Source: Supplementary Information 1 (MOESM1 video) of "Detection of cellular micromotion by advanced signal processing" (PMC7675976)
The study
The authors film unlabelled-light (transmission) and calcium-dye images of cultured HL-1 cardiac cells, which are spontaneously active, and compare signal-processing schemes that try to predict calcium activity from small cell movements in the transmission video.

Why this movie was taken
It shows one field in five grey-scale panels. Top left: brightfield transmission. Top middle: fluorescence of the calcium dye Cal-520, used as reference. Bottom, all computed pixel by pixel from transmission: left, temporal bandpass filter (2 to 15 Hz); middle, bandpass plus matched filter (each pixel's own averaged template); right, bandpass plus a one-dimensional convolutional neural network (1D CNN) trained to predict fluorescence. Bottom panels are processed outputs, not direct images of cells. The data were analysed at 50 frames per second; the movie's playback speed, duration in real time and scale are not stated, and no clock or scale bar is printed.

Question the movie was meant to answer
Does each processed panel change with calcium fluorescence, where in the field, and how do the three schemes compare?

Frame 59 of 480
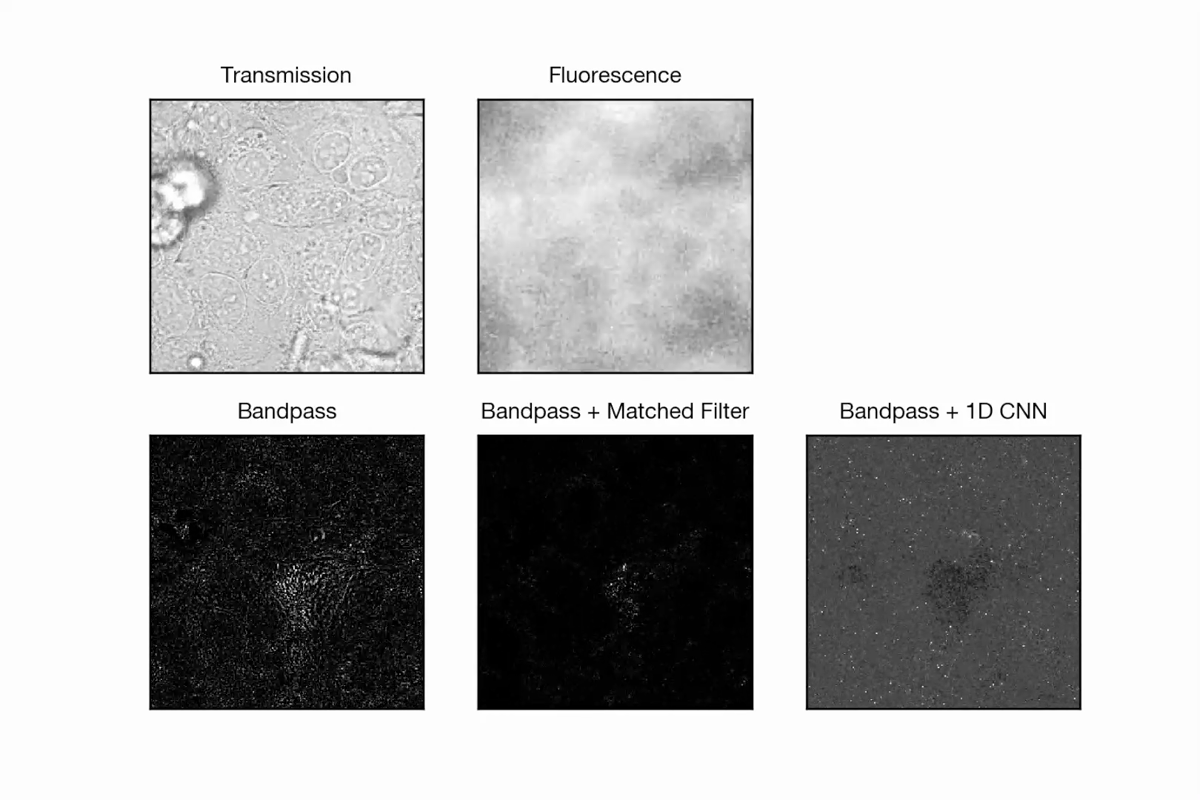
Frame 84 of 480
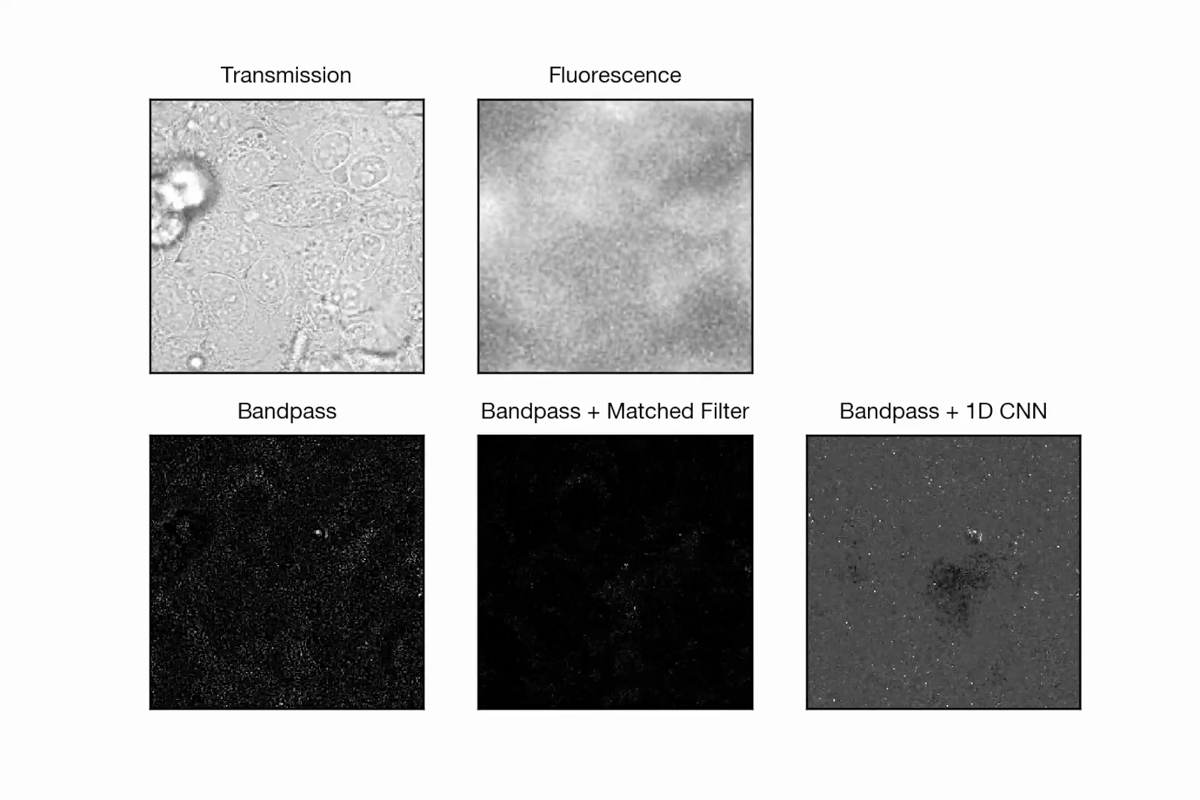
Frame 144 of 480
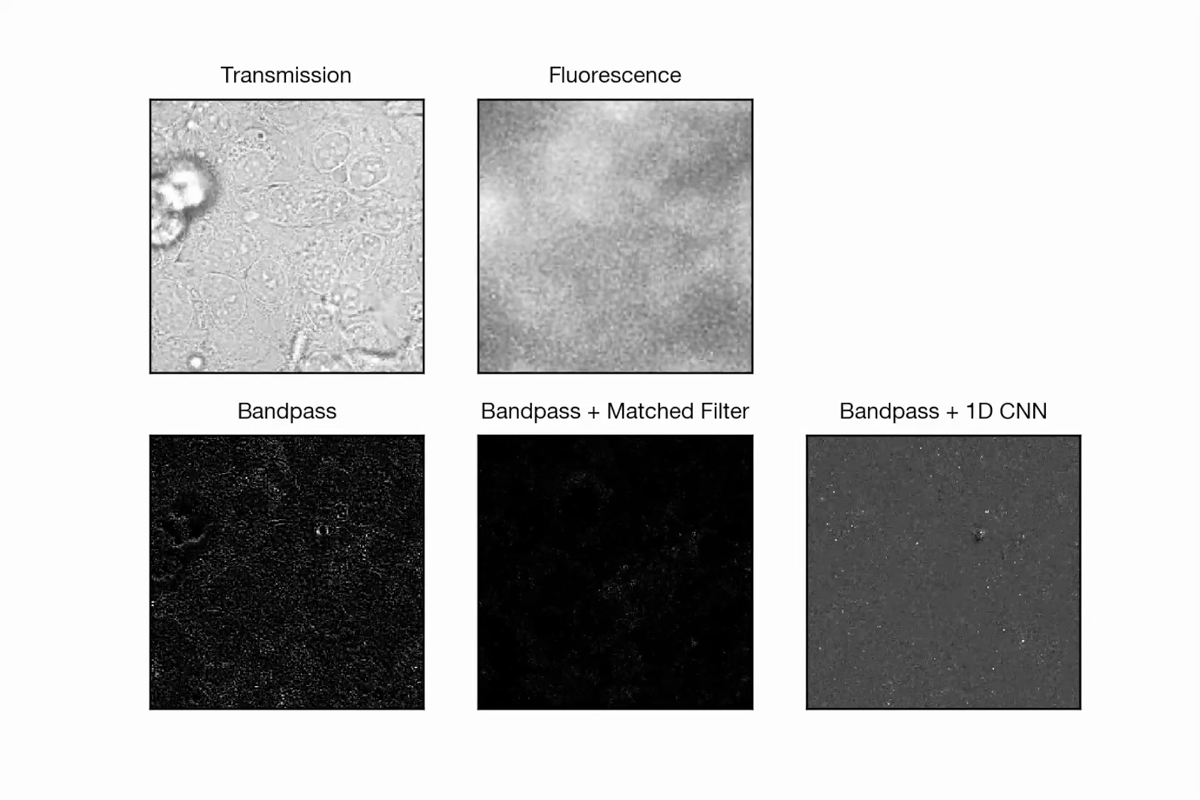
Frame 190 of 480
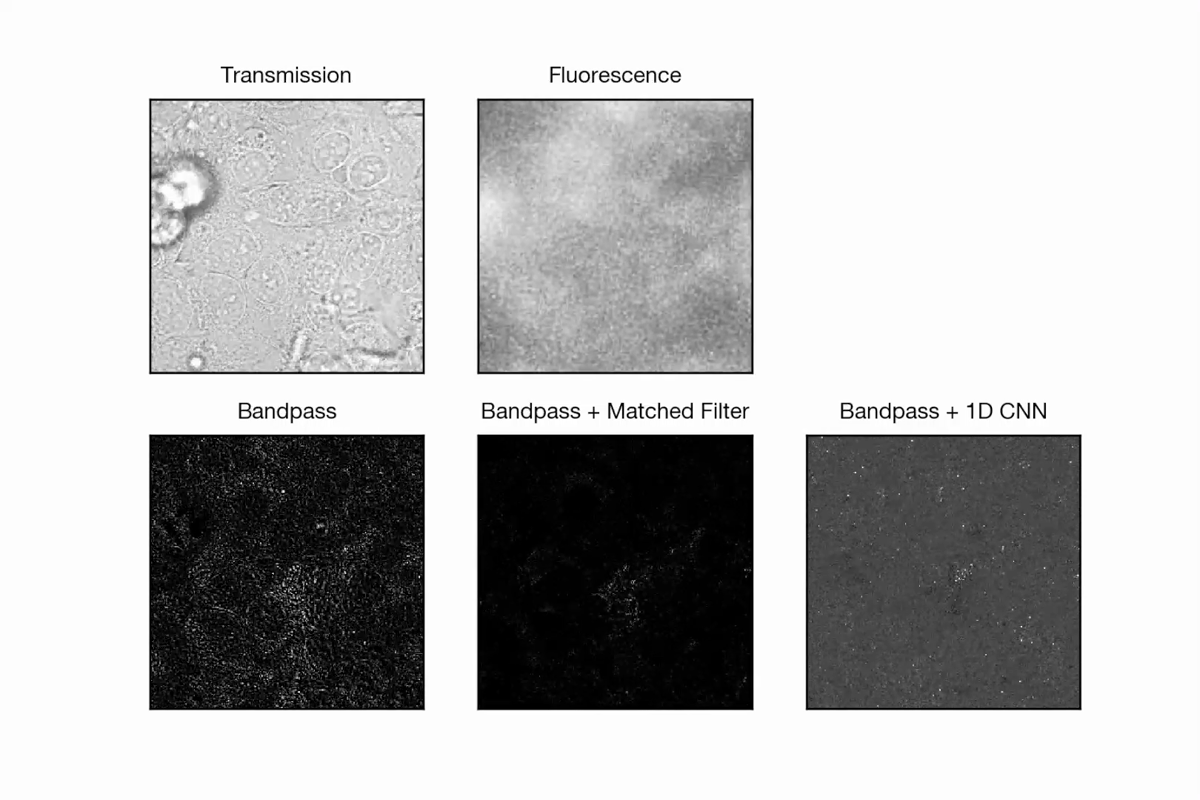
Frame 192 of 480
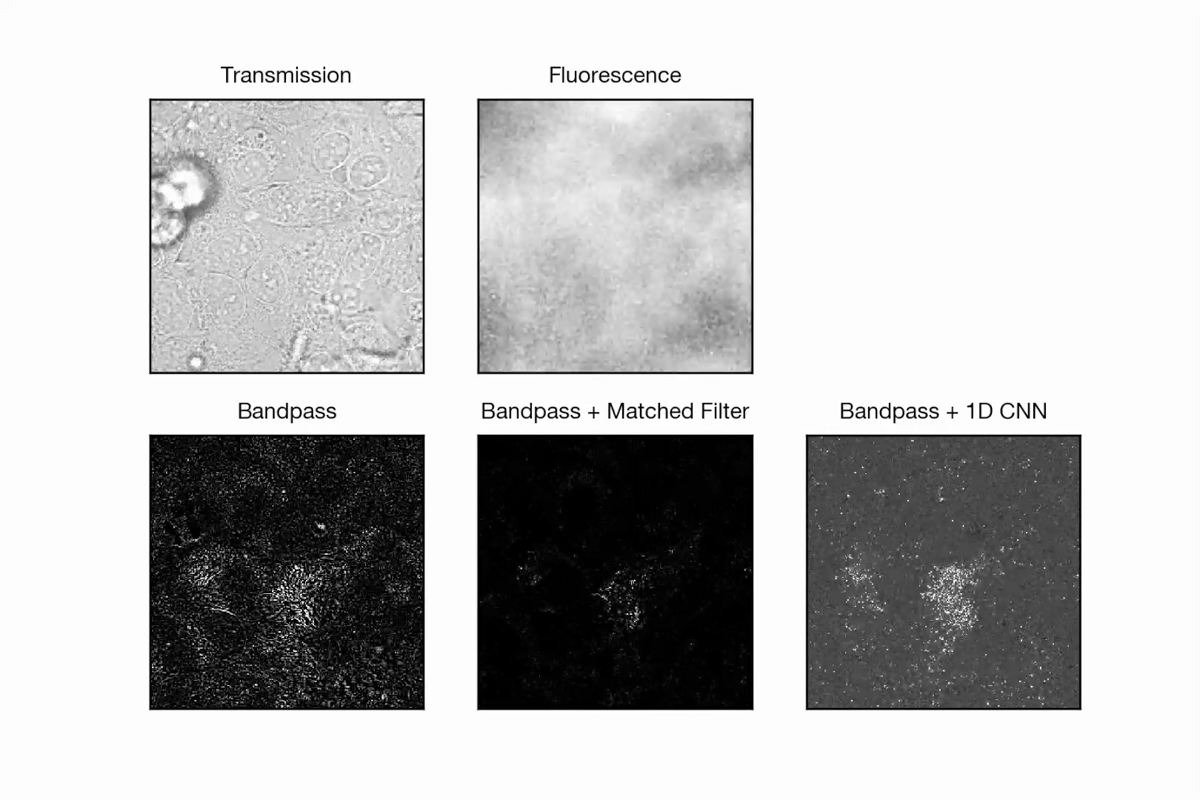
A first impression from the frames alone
One sheet-wide calcium transient, but detectable contraction in the same few cells at every beat. Seen: Cal-520 rises over nearly the whole field at all four beats (frames 59, 192, 382, 449). Bandpass and CNN bursts return to the same central group and side patch each time (frames 69, 198, 389, 452), and strong CNN brightening covers only a small part of the field. Known: some HL-1 clones keep calcium transients without contracting [PMC3938655]. Inference: this one sheet may mix mechanically competent cells with excitable cells that barely shorten. Cells without good optical edges, or held more firmly, could also contract without being detected. The background does not explain why the map is so sparse and so stable.

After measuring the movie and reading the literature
Whole field fires calcium; few patches visibly move
In this one field of heart-derived cells, calcium rises everywhere at all four beats but strong movement returns to the same central and side patches; the source paper already maps this and names one region silent.

The cause cannot be tested with this movie: there is no force, bead, sarcomere or focus measurement, and no second movie. What can be tested is whether calcium and movement cover different areas.

HL-1 cells are a beating atrial muscle line. At each beat calcium rises and should make the cell shorten. The first reader noted that calcium rises across the field while movement keeps to the same few places, and suggested that contracting cells are mixed with cells that are excited but hardly shorten.

The observation holds for strong movement. In one field with four beats, 64 of 64 tiles show the calcium rise at 4 of 4 beats. Strong movement covers about 3-9% of the field. The central patch returns at 4 of 4 beats; the side patch at 4 of 4 in the neural-network panel and 3 of 4 in the bandpass panel; the lower-right patch at 3 of 4 in the network panel and at none in the bandpass. Movement maps correlate at 0.79-0.97 between beats and at about zero between control windows. The untrained bandpass finds the same places, so the network did not invent them.

One test narrows the claim. When tiles are averaged, weak movement is wider: 19 of 64 tiles move at every beat in at least one panel, 50 of 64 at least once, and 14 of 64 never. Some single hits come from beat 192 alone. Movement is therefore graded, and cells were not counted. In the upper silent region the bandpass excess depends on beat 192.

Two simple explanations were weakened. Quiet areas have as much optical texture as moving ones. Calcium size covaries with movement, but 45% of pixels with an equally large rise are quiet. Real variation in movement is favoured at about 50%. Out-of-plane or sub-pixel movement, restraint and passive pulling remain open.

The source paper already reports this. Fig. 3b-d shows the same patches beside widespread calcium in Fig. 3e, Fig. 3f names strong, weak and silent regions, Fig. 4 plots calcium spikes without detected movement in the silent one, and the Discussion says so. Beat times match the first half of Fig. 4. All five figures were viewed; Fig. 2 is only a scheme.

The biological idea has a precedent: HL-1 cells are functionally heterogeneous, and one clone lost contraction and sarcomere order but kept electrical activity and calcium transients (PMC3938655). The finding is real, already plotted, and of low novelty.

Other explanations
1. Detection or optics (about 30%): movement below one pixel, out of focus or along the optical axis. For: the paper says the weak region may move out of focus and the central cell may sit in another layer; weak signals appear once tiles are averaged. Against: in-plane texture is equal in moving and quiet areas, but texture in the moving cell's own layer is unknown.
2. Mechanical restraint (about 12%): quiet cells make force but are held by substrate or neighbours. Untested.
3. Passive pulling by few contracting cells (compatible with the main reading): the weak graded surround fits it; the separate side patch, 4 of 4 beats in CNN, suggests more than one source. Untested.
4. Processing artefact (under 3%): 1D CNN has no position input and was trained on later frames; bandpass agrees. The matched filter uses each pixel's own template, so its stable map is not independent.
5. Fluorescence blur from a few cells (under 5%): the silent region rises 24-30 grey levels against 29-38 in the centre; that this is too much for spill-over is inference.

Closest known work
PMC7675976 (opened, source): same field, same observation; nothing new is left in the observation. PMC3938655 (opened), the nearest other paper: parent HL-1 line called functionally heterogeneous; clone 2 non-contracting with spontaneous electrical activity, calcium transients and lost sarcomeric alpha-actinin order; it cites earlier work that selected non-contractile HL-1 cells. What differs: separate clones rather than neighbours in one field; this remainder is untested here. PMC5754453 (seen in search only, not opened): simultaneous contraction and calcium video in iPSC cardiomyocytes. Other search results were not closer by title and opening.

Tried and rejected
Texture explains the map: gradients equal or lower in moving pixels at four scales and three definitions of quiet. Calcium amplitude explains the map: weak covariance only; 45% of high-calcium pixels quiet. Hidden motion in the silent region: bandpass excess p=0.002 with a one-sided baseline, p=0.014 two-sided and p=0.13 without beat 192; its pattern does not repeat (bandpass pair r 0.02-0.16, null 95% 0.26; centre 0.91-0.98). For the CNN this pattern test is uninformative in the centre, where the null 95% is 0.92. 'Strictly few places': weakened by the tile test. Onset timing between regions: not possible, fluorescence frames repeat. Motion from raw transmission: not attempted because of the 90-frame steps.

